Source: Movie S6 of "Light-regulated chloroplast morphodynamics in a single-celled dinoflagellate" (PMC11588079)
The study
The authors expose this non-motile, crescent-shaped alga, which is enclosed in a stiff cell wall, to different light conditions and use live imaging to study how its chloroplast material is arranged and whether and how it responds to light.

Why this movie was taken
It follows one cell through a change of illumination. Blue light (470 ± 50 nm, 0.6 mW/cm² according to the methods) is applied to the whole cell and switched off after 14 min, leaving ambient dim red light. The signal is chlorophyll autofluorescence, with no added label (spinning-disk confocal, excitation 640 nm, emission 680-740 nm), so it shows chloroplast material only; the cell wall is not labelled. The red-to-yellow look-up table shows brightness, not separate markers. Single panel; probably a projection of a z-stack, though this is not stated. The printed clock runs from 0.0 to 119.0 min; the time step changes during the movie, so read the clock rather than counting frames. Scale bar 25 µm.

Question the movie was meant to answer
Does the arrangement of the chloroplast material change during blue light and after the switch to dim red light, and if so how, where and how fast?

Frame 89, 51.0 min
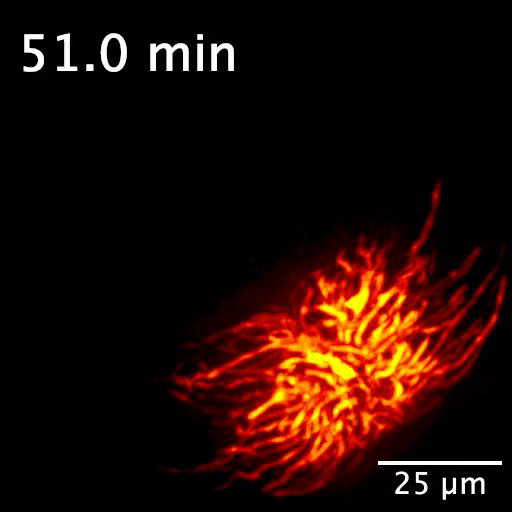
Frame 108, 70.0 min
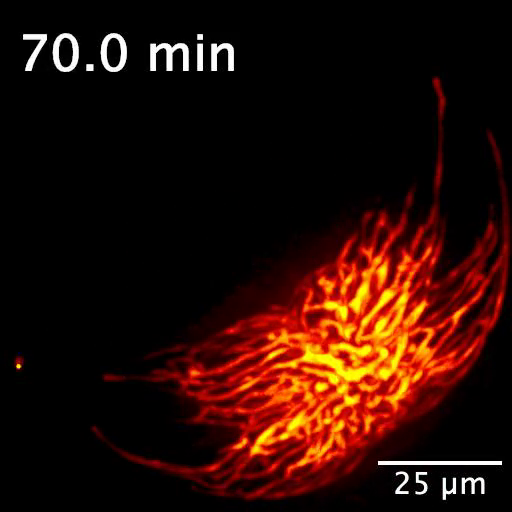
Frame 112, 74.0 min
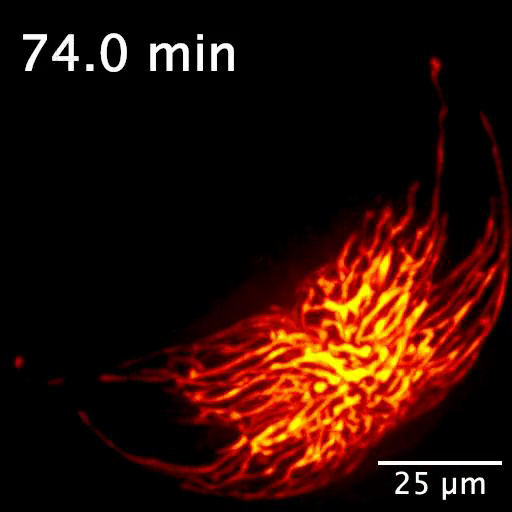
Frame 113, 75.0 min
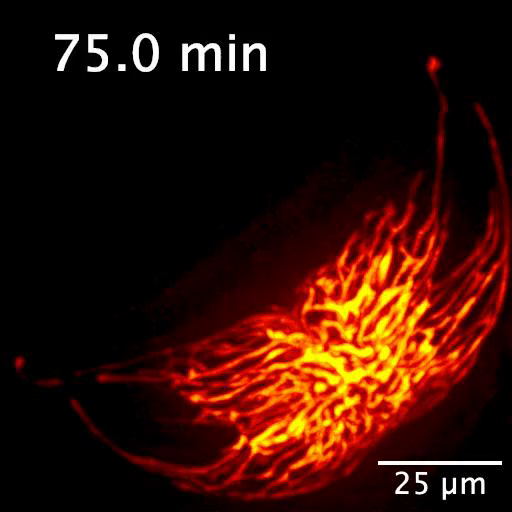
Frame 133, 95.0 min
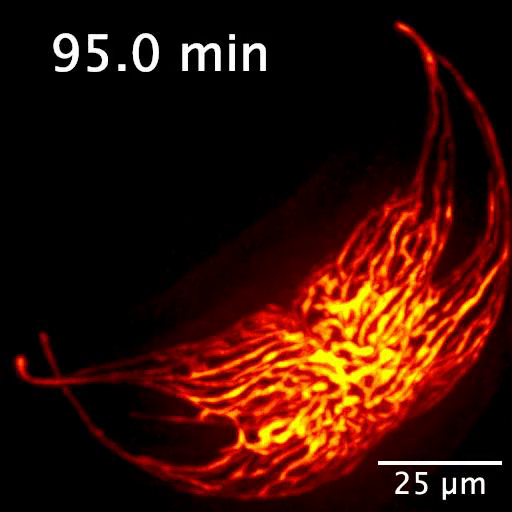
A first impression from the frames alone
Chlorophyll spot appears at the horn end before any visible strand reaches it, then becomes the strand's cap. Frames: an isolated faint spot is present near the horn's end by about 54-56 min, while the nearest visible strand tip is tens of µm behind. A faint fragment runs outward toward it, a short segment later appears in the gap, and by about 78-83 min a continuous strand ends in this spot. It lies within a few µm of the original horn tip at 0.0 min. Inference: a small plastid piece may have travelled ahead on a pre-existing cytoplasmic strand, a remnant may have stayed at the tip and regained fluorescence, or a very thin plastid bridge persisted below detection. The last two would mean that collapse does not fully empty the horn, and that recovery partly refills a retained scaffold.

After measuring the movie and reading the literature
Chloroplast spot at horn tip precedes visible strand
In one horn of one alga, as the collapsed chloroplast spread back out in dim red light, a glowing spot appeared at the horn tip while the nearest visible strand was still about 25 µm behind; faint patches then appeared further and further out, the spot brightened as they reached it, and it became the strand's end.

The test that would settle this finding, a look for a faint plastid thread in the unclipped z-stack, could not be run, and the event is seen in one of two horn tips of one cell.

Pyrocystis lunula pulls its net-like chloroplast into a ball under blue light and spreads it again in dim red light. The observation holds: the left horn tip is dark from 14 to 52 min, then a spot rises over frames 91-96 and persists. It starts 1.7 µm from the old tip, while the nearest strand is 30 µm behind at a strict threshold, or about 25 µm counting its faint end.

Between them, patches appear progressively further out. The first leaves the strand's faint end at frames 92-93 and merges with the spot at frame 100. Its leading edge advances at 2.4-2.7 µm/min depending on the frames used, against 0.44 µm/min for the strand front. Spot brightness, flat over frames 93-97, rises three to four fold by frames 102-104. This favours delivery from the centre over a remnant recovering its fluorescence, as does the tip being seen to leave in frames 3-6.

Several measurements go against separate travelling pieces. The first patch nearly vanishes at frame 95, and its edge steps back twice. The spot begins to rise before the merge and keeps rising over frames 104-112 without a visible arrival. The second patch moves under 3 µm, and the third spreads rather than travels. A thread too thin to display, with swellings on it, explains these about as well. The background is clipped, and an offset change at frame 113 helps the bridge appear complete. Movie S5 shows a bead on a faint thread.

Support from elsewhere is indirect. In Movie S4 a piece appears separate from a retracting strand and stays so. Movie S2, another cell in brightfield, shows cytoplasmic strands reaching the horn ends while the chloroplast is collapsed. None of five movies opened shows fluorescence recovery, and the upper horn of this cell refills as one connected strand. Cause and motor are untested.

The paper does not report the event. Fig. 2B skips from 45 to 119 min, the text argues for permanent connection, and small components are discarded in analysis. In Chara, the nearest other case opened, whole chloroplasts detach and resettle over weeks. Older Pyrocystis papers are unchecked. The authors deposited microscope data, where the gap could be examined.

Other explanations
(a) Unbroken thin thread below the display cut-off, with swellings passing along it: about 38%. FOR: clipping to black; more faint material in the gap at the frame 113 offset change; spot growth without visible arrivals at frames 104-112; bead on a faint thread at a retracting tip in Movie S5. AGAINST: at frame 113 gaps are still visible on both sides of the middle segment; nothing steady outlines a thread. Not excluded.
(b) Remnant at the tip that brightened again: about 8%. FOR: 1.7 µm from the old tip; clipping could hide a dim one. AGAINST: the tip is seen leaving in frames 3-6 and the ROI falls to 3 by frame 6; the main mass is bright again by 14 min while the spot rises only at 53 min.
(c) A strand leaving the recorded z-range and re-entering at the hook: about 10%. FOR: the horn end is hooked and the patch fades mid-route. AGAINST: methods give 50-120 z-steps, but whether the movie is a full projection is not stated, so this cannot be tested.
(d) Debris, hot pixel or object outside the wall: about 2%. It persists for 66 min and becomes the strand end. The wall is unlabelled, so its side of the wall is inferred.

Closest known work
Nearest opened: PMC11588079 (source, opened). Same: slow expansion, actin dependence, strands following their initial paths. Left as new: an isolated tip spot and patches ahead of the strand front.
PMC12086157 (Chara, opened in passages). Same: chloroplasts detach, are carried by the endoplasm and resettle in an emptied zone, actin-dependent. Differs: discrete plastids, light damage, weeks, another organism.
PMC5815851 (abstract only): stromules extend along microtubules and predict chloroplast direction. Differs: land plant, stromules rather than chlorophyll-bearing pieces.
PMC10726010 (abstract only): plastid-ER contacts and stromule extension. Differs: no chlorophyll packets.
Source references 39, 44 and 45 on P. lunula circadian chloroplast migration did not come up in the open search and are unchecked; they could already describe separate plastids or plastid traffic in strands.

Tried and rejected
Averaging frames 52-90 at the tip for hidden signal: averaged-frame maximum 1.0, uninformative about faint signal because the display is clipped to zero. Hot pixel: rejected for the spot, accepted for frame 108. Display step as sole cause: it occurs at frame 113, after the spot and first patch. Upper horn as a second case: came out against; its strand advances as one connected component from y=198 (frame 85) to 23 (frame 124), with a bulb and thin neck near frame 112, which shows too that the component test reports continuity where a strand is continuous. Isolation test in S5, S8 and S9 picked up ordinary retracting strands and cannot serve as a repeat. S2 shows tracks but its chloroplast stays collapsed, so it does not test refilling.

